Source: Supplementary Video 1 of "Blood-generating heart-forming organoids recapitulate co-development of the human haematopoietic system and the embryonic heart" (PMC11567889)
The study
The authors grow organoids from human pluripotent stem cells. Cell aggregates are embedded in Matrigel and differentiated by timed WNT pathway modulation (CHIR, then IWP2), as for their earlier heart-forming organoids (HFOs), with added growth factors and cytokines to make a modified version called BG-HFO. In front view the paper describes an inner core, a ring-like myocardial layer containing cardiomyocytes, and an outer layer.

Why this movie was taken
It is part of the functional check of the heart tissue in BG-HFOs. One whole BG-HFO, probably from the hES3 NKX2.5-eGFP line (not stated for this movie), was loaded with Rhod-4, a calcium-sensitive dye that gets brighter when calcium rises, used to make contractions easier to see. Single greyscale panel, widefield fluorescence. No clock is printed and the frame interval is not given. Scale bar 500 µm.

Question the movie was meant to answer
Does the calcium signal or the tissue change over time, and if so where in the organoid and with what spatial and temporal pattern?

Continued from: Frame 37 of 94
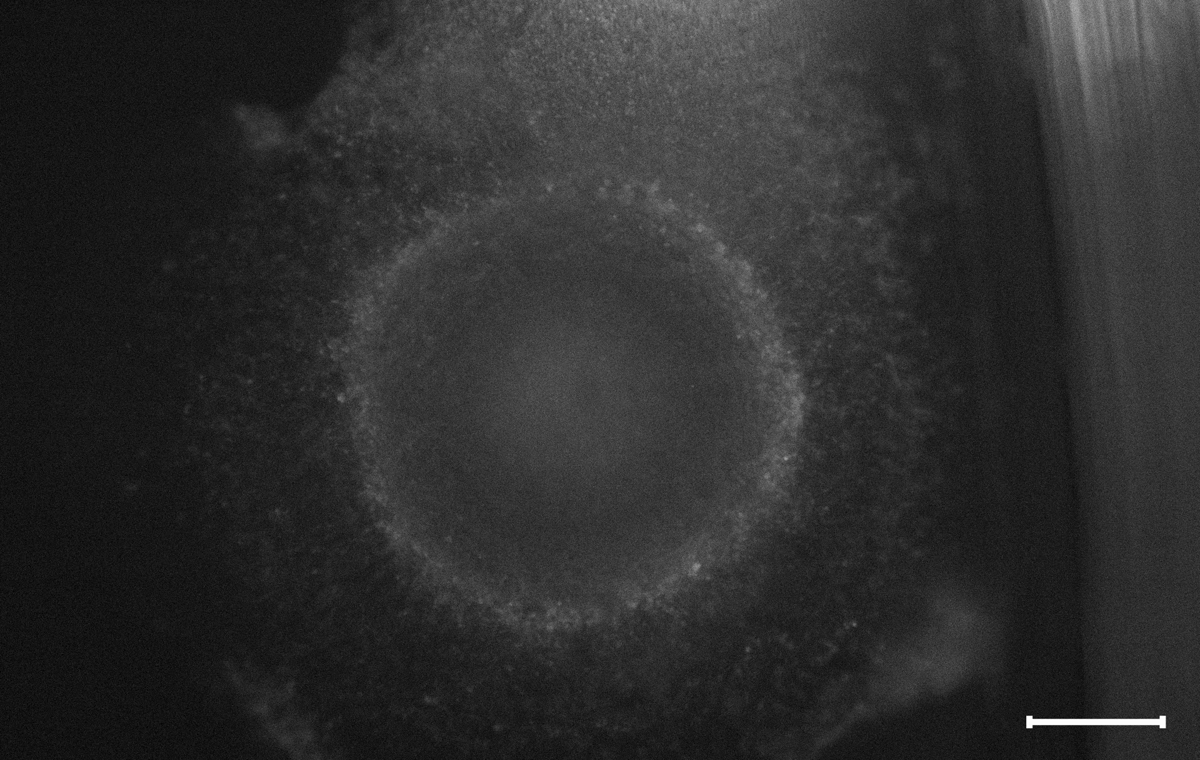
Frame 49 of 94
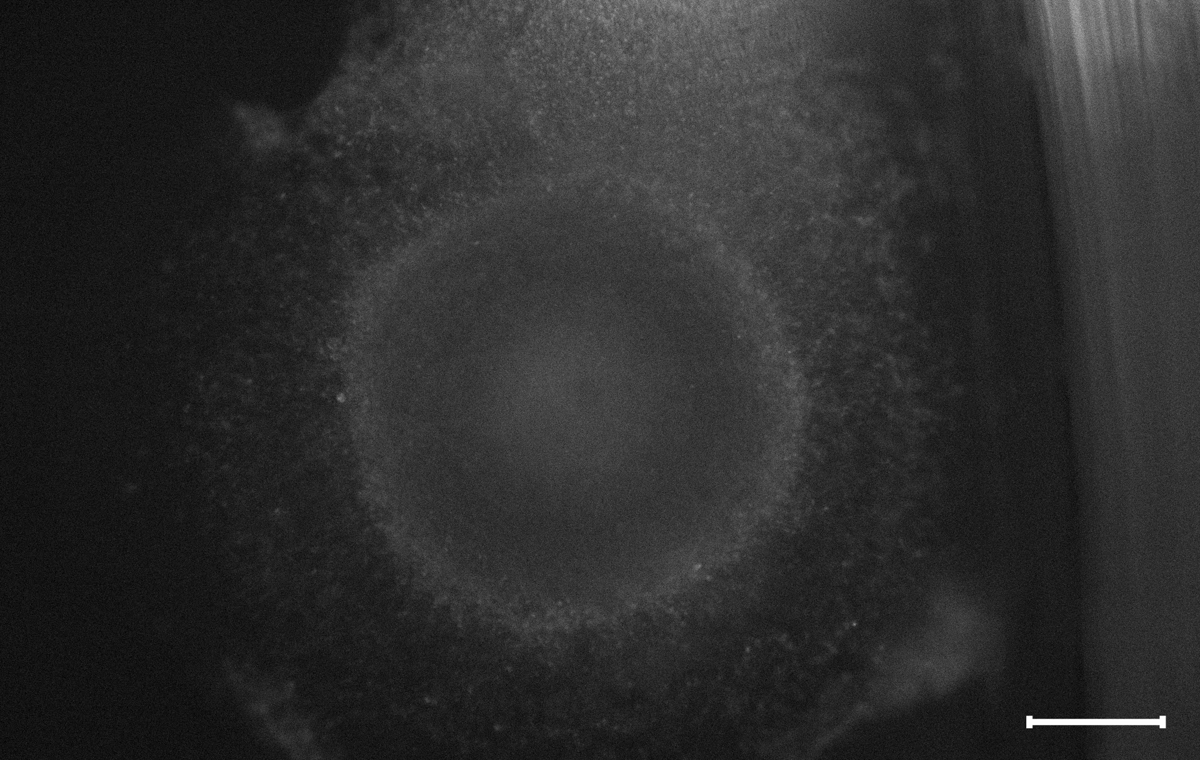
The cardiomyocytes finish clearing the second transient, the myocardial ring rests, and in the current frame a small stretch of its far arc begins to fire again. Rhod-4 falls up to about frame 41 to 43, mainly as the wall-facing arc loses its remaining excess. It then stays low and nearly level to frame 48, leaving a faint, diffuse band, while the core and outer layer hold steady. The first beat took a similar fast-then-slow course, so calcium removal, probably by SERCA and the sodium-calcium exchanger, appears reproducible over these two beats.

The new rise is small, only about three per cent of the second beat's, but it is confined to the inner part of the arc away from the wall and absent elsewhere, so a lamp change cannot explain it. It marks a likely initiation site for the next beat, some 16 frames after the last peak. The outline has not moved, as expected if calcium enters before force develops.

The single cell outside the far arc flares again at frames 48 to 49, roughly 0.3 mm from this site. It also flared around frames 18 and 35 without a beat following, so its timing here need not mean that it triggers one.

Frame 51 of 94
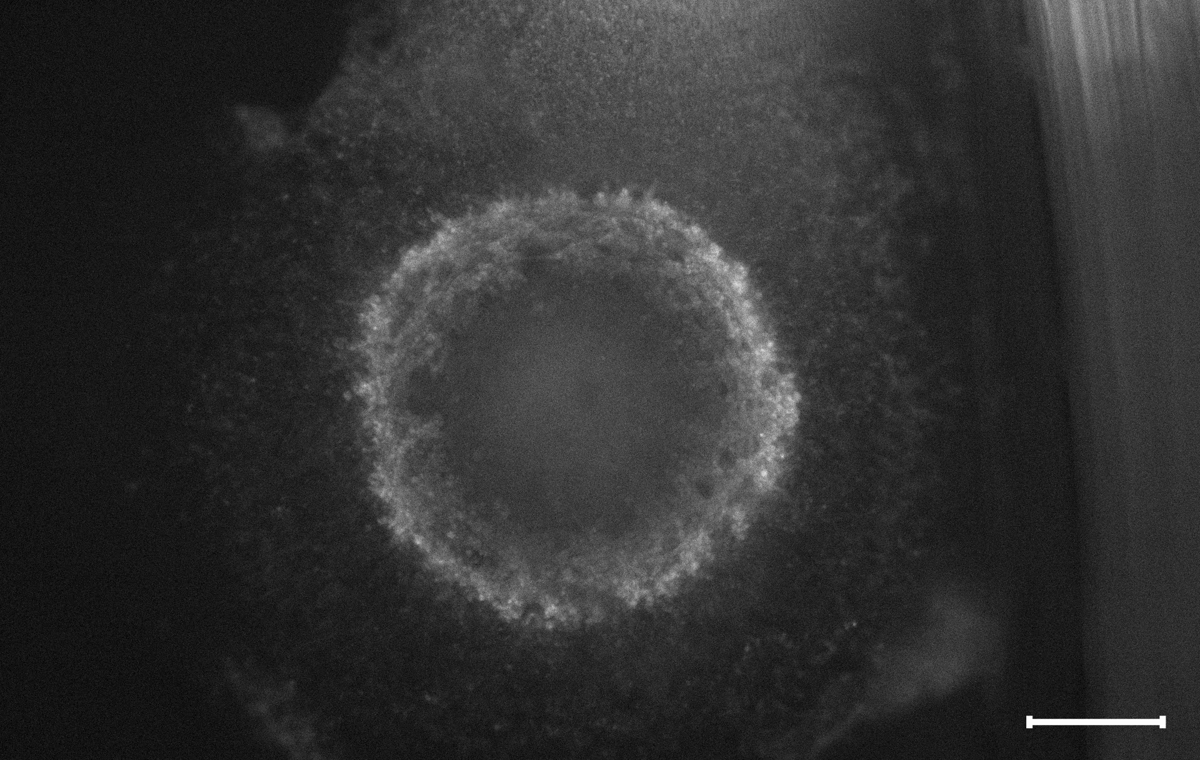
The myocardial ring fires a third full transient, growing out of the faint rise on the far arc at frame 49. It follows the second by about 18 frames rather than roughly 30, so the spontaneous rhythm is irregular over these two intervals. The pacemaking cells probably reached threshold sooner this time.

Calcium jumps around the whole circumference, including the inner-edge strands, in one frame and climbs further in the next, while the core stays dim. Such fast, complete recruitment again points to well-coupled cardiomyocytes. The far arc has made about four-fifths of its rise in the first frame and the wall-facing arc about half, which then gains most in the second, repeating the earlier order. Together with the onset at frame 49, this makes a start on the far side likely, with activation reaching the wall side well under a frame later; no travelling front is resolved. Small dark gaps within the wall-facing arc may be spaces or cells that do not respond.

The outer edge draws inward on opposite sides, more clearly in the second frame, so shortening lags calcium, as expected while troponin binds it and crossbridges build force.

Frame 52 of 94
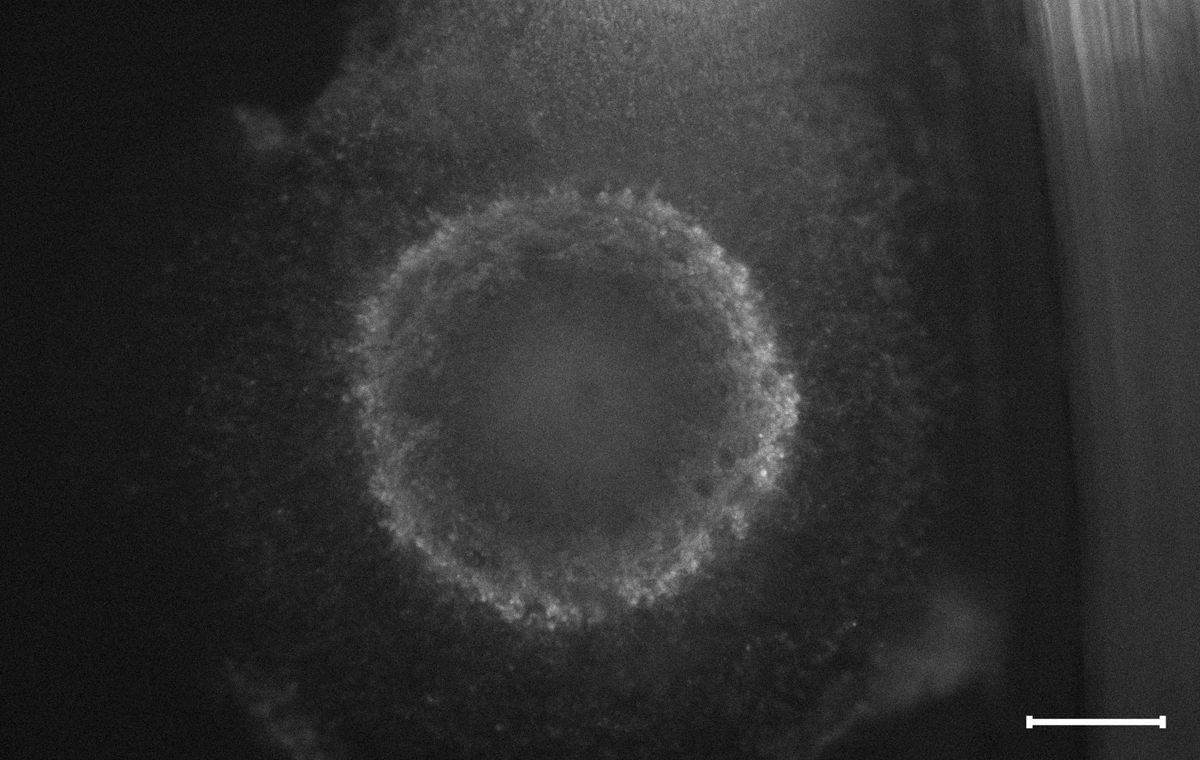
The cardiomyocytes have begun clearing the third transient, only one frame after its brightest point, and they do so unevenly. Rhod-4 falls most along the arc away from the wall and in the inner-edge strands, which lose contrast and blend into haze, while the wall-facing arc keeps most of its signal. The core dims only slightly, so the loss belongs to the muscle layer. All three beats now show this order. The early beat therefore did not disturb the spatial pattern, which suggests a similar activation route, although slower calcium removal on the wall side is still possible.

Relaxation follows the same order. The wall side stays fully shortened, with grains and gaps holding their positions, while the far side has already moved back by about 5 µm, roughly a quarter of its inward excursion. Each side thus relaxes in step with its own calcium, the far arc having lost some two-fifths of its rise, as expected if troponin unloads and crossbridges detach locally.

The dark gaps in the wall-facing arc keep their place and shape, favouring fixed spaces or poorly loaded cells.

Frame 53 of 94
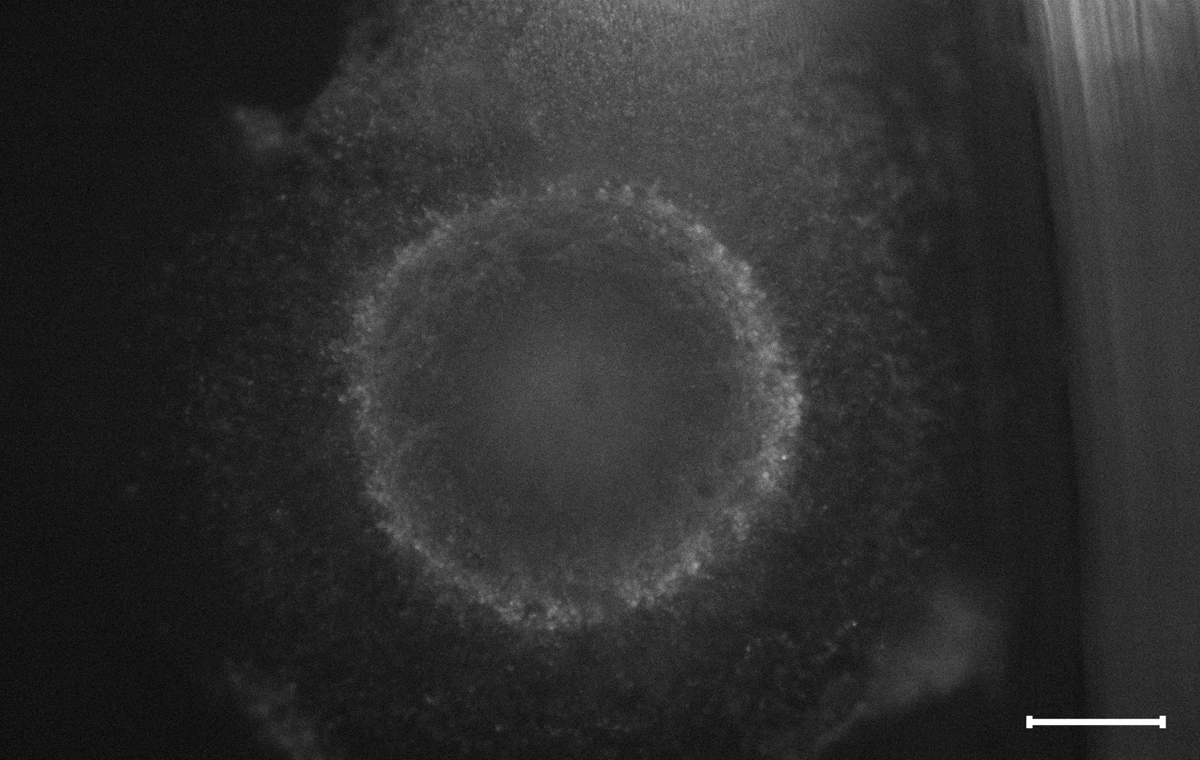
The cardiomyocytes enter the steep part of calcium clearance, and the whole myocardial ring now visibly relaxes. Rhod-4 drops around the whole circumference in one frame. The inner-edge strands mostly fade and the arc away from the wall thins to a faint rim, while the wall-facing arc dims too but stays brightest. The core hardly changes. The early beat is thus decaying much as the second did, so the shorter rest before it has not obviously slowed removal, probably by SERCA and the sodium-calcium exchanger.

The ring's outer edge moves outward on both sides, by about 10 µm on the far side and 8 µm beside the wall, so even the wall-facing muscle, still fully shortened a frame ago, gives up about half of its shortening. Relaxation therefore stays close behind the fall in calcium, within about a frame, as expected while troponin unloads and crossbridges detach.

The dark gaps nearly disappear as the surrounding muscle dims, so they may be spaces or unresponsive cells visible mainly against active neighbours, and I cannot favour poor loading.

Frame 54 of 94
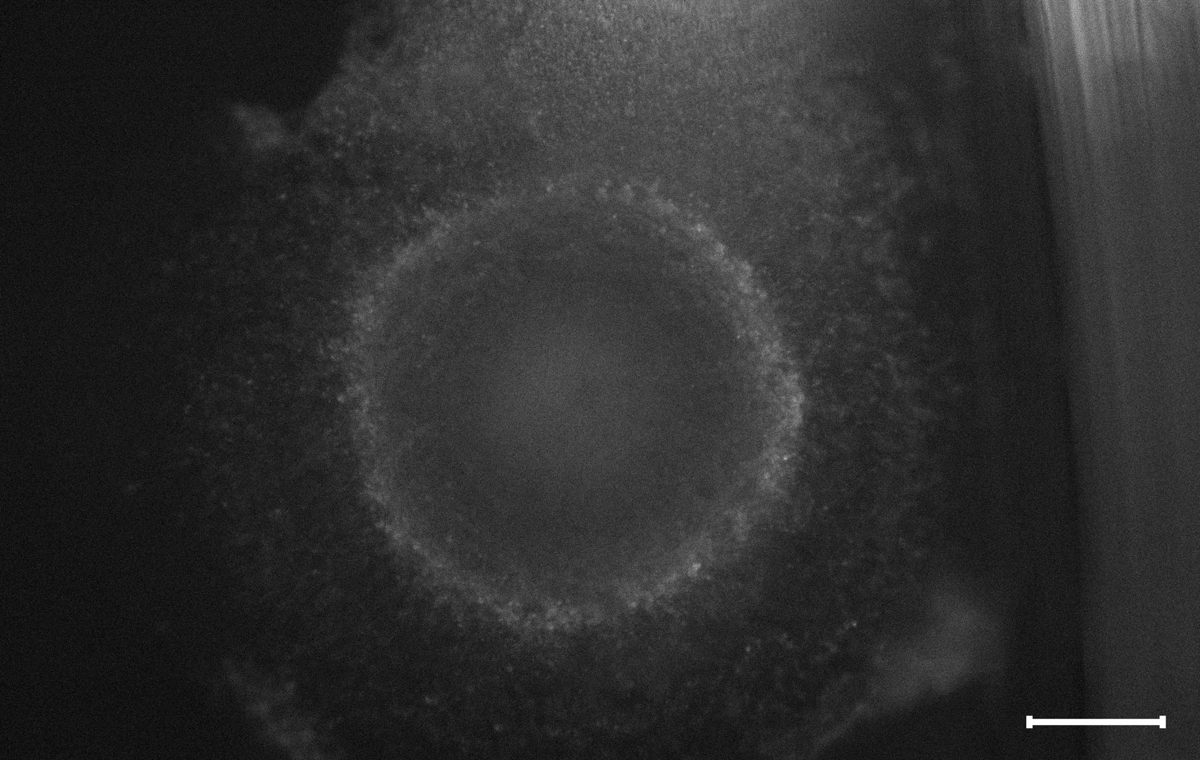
The cardiomyocytes keep pumping down calcium from the third transient, and mechanical relaxation is nearly over. Rhod-4 falls around the whole circumference in this frame: the last inner-edge strands on the far side dissolve into haze, and the wall-facing arc loses much of its excess but still stays brightest. The core holds level, so the loss again belongs to the muscle layer.

Three frames after its brightest point, the ring is a faint rim, close to the state the first beat reached after a similar delay. The shorter rest before this beat therefore still shows no obvious effect on clearance, probably by SERCA and the sodium-calcium exchanger, although small differences would be missed at this sampling.

The outer edge barely moves outward compared with the previous frame, while calcium continues to drop. Most crossbridges have thus probably detached already. A few sharp grains in the wall-facing arc persist as their neighbours dim, so these spots may be individual cells with heavier dye loading or high resting calcium.

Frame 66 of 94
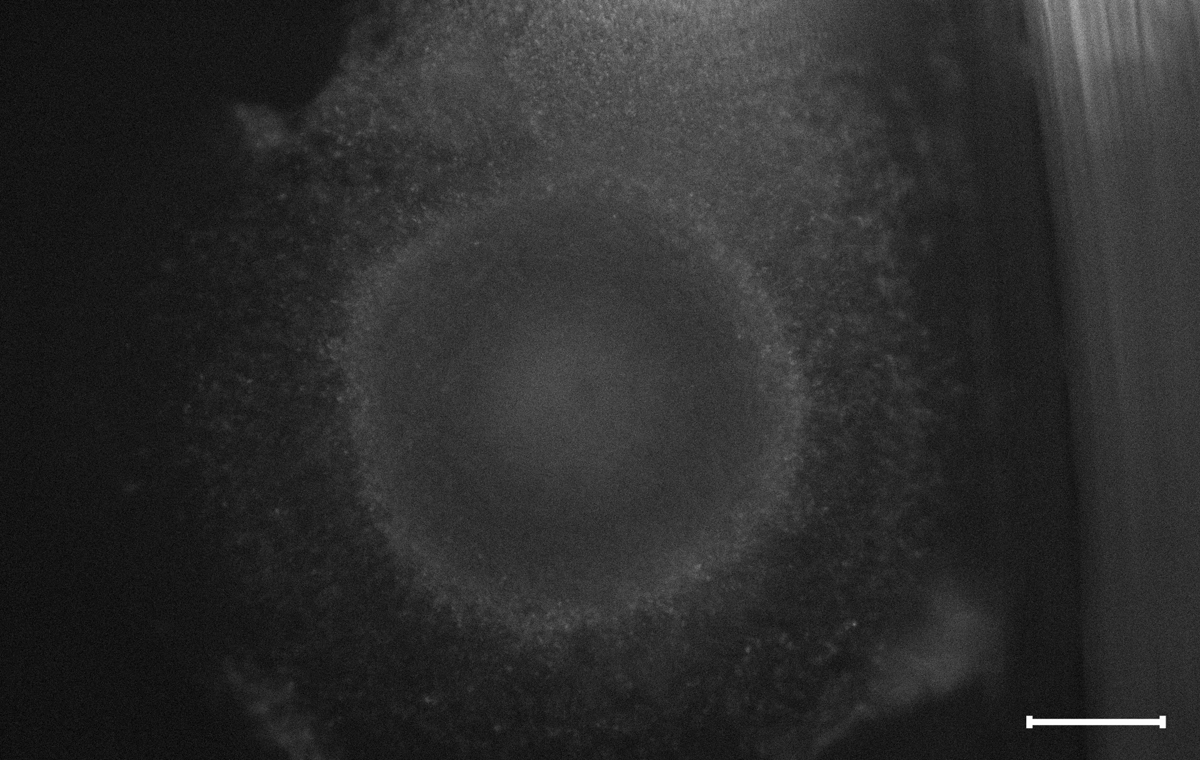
The cardiomyocytes finish clearing the third transient, and the myocardial ring returns to rest. Rhod-4 keeps falling to about frame 60, mostly as the wall-facing arc loses its remaining excess, then stays low and nearly even through frame 66, while the core holds steady. All three beats therefore end in the same fast-then-slow decline, and the early timing of this one left no obvious calcium overload. SERCA and the sodium-calcium exchanger are probably balancing a small resting leak.

The ring's outline stays steady once calcium is low, as expected of relaxed muscle. No new beat has begun 15 frames after the peak, which still fits either earlier interval, so the pacemaking cells are probably still below threshold.

Most of the sharp wall-side grains that I suggested at frame 54 were heavily loaded or high in resting calcium have now faded with the arc, so they were more likely active cells late in their own decay; one remains faintly visible.

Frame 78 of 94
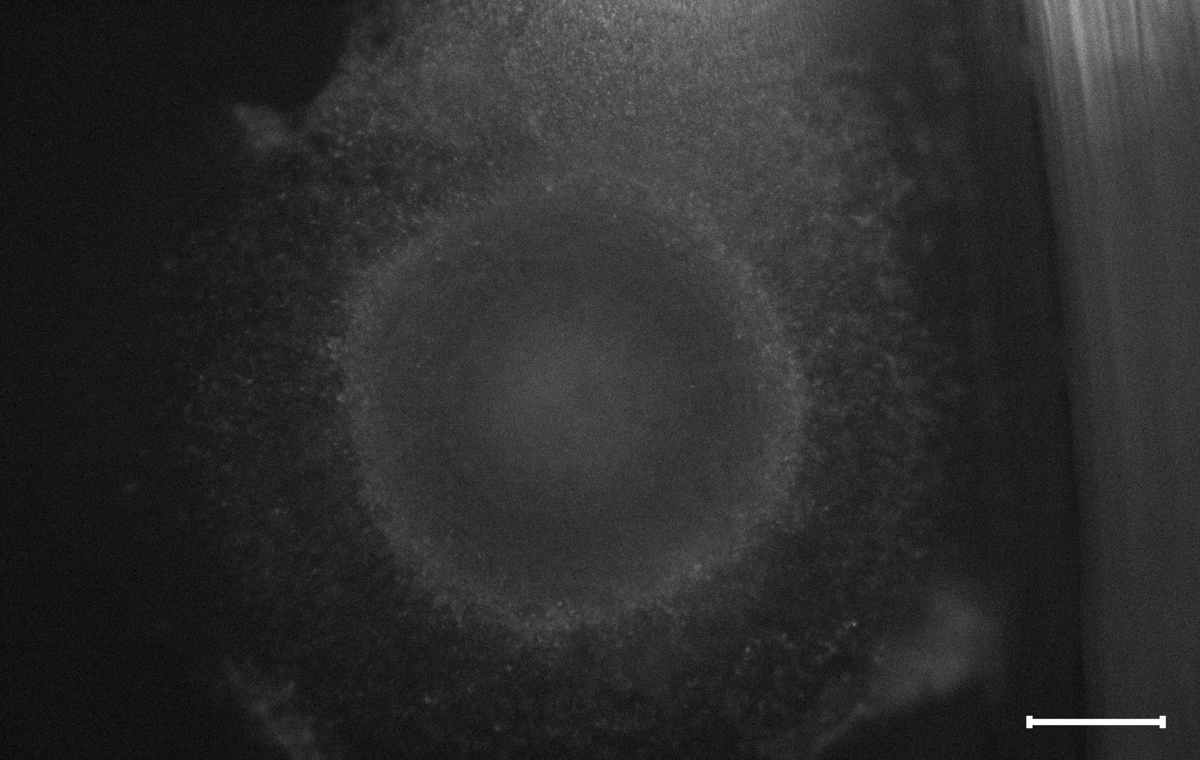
The myocardial ring stays at rest, with its cardiomyocytes holding calcium low and its outline steady, but a few cells on the side away from the wall fire on their own. The small cluster that flashed around frame 20 brightens at frame 68, peaks at frame 69 and fades steadily to near background by frame 78, repeating its earlier flash in size and course. The single cell next to it flares at frames 71 to 72 and dims over the next few frames. A third spot, within the rim farther along, brightens weakly from about frame 74 to 77.

Their staggered timing suggests separate local calcium release or entry, though the close pair could be linked by a diffusing signal. The ring does not respond, so these cells are probably poorly coupled to it, or supply too little current to excite it. The single cell has now flared around frames 18, 35, 49 and 72, twice in mid-pause, once just after a beat and once just before one, so it keeps its own time rather than following or pacing the muscle. The cluster's slower decay than the ring's beats fits store-release signalling in non-muscle cells, but does not prove it.

At 27 frames after the last peak, the pause already exceeds the 18-frame interval, so the early third beat did not begin a sustained faster rhythm.

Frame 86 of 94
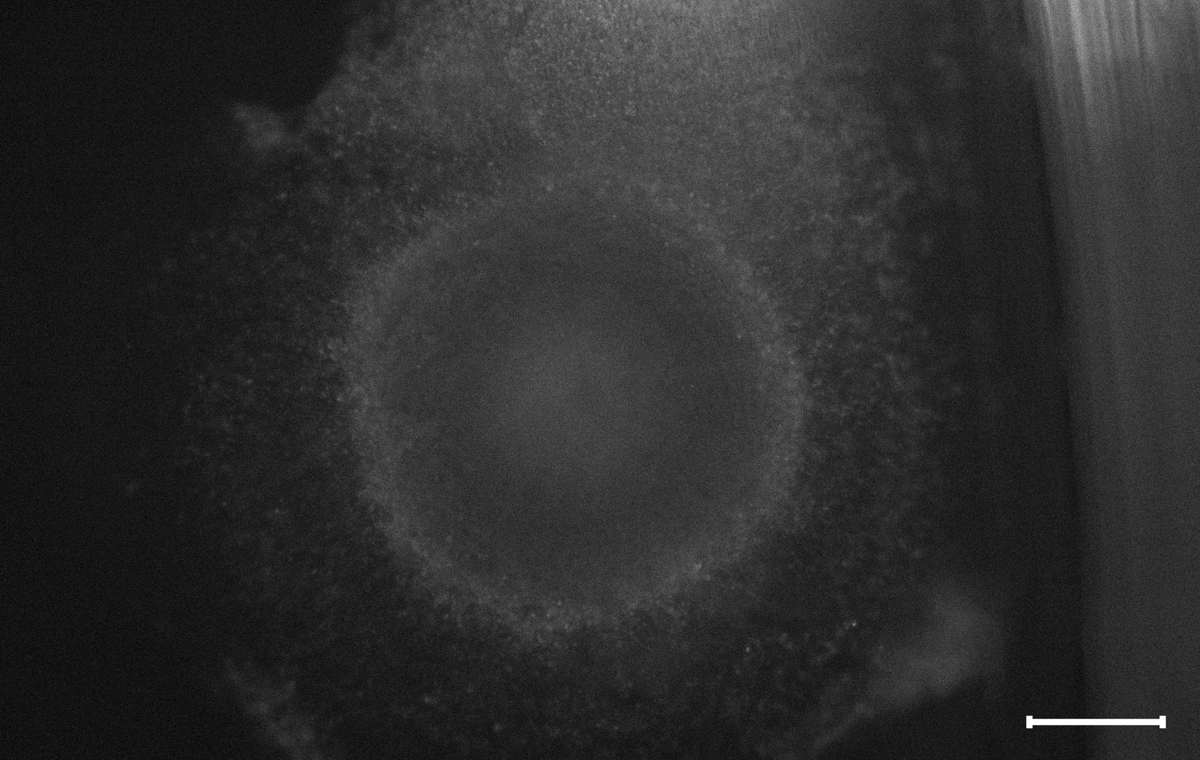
The myocardial ring stays at rest through frame 85, then its cardiomyocytes probably begin a fourth transient in the current frame. Rhod-4 rises along the arc away from the wall, where strand-like tissue on the inner edge starts to reappear, while the wall-facing arc and the core change little. The restriction to one arc argues against a lamp change. The rise is strongest in the same small stretch of the far arc where the third beat began at frame 49, to within a few tens of micrometres, and fades away from it in both directions. That favours a fixed initiation site there, or a fixed point where activation from deeper tissue first reaches the ring.

The outline has not clearly moved, as expected if calcium enters before crossbridges build force. The neighbouring cells that flashed around frames 68 to 77 had already quietened, so they are unlikely to have triggered this rise directly.

If the whole ring follows, the pause since the third beat is about 35 frames, the longest so far. The pacemaking cells would then be reaching threshold irregularly, although intermittent failure of impulses to spread is also possible.

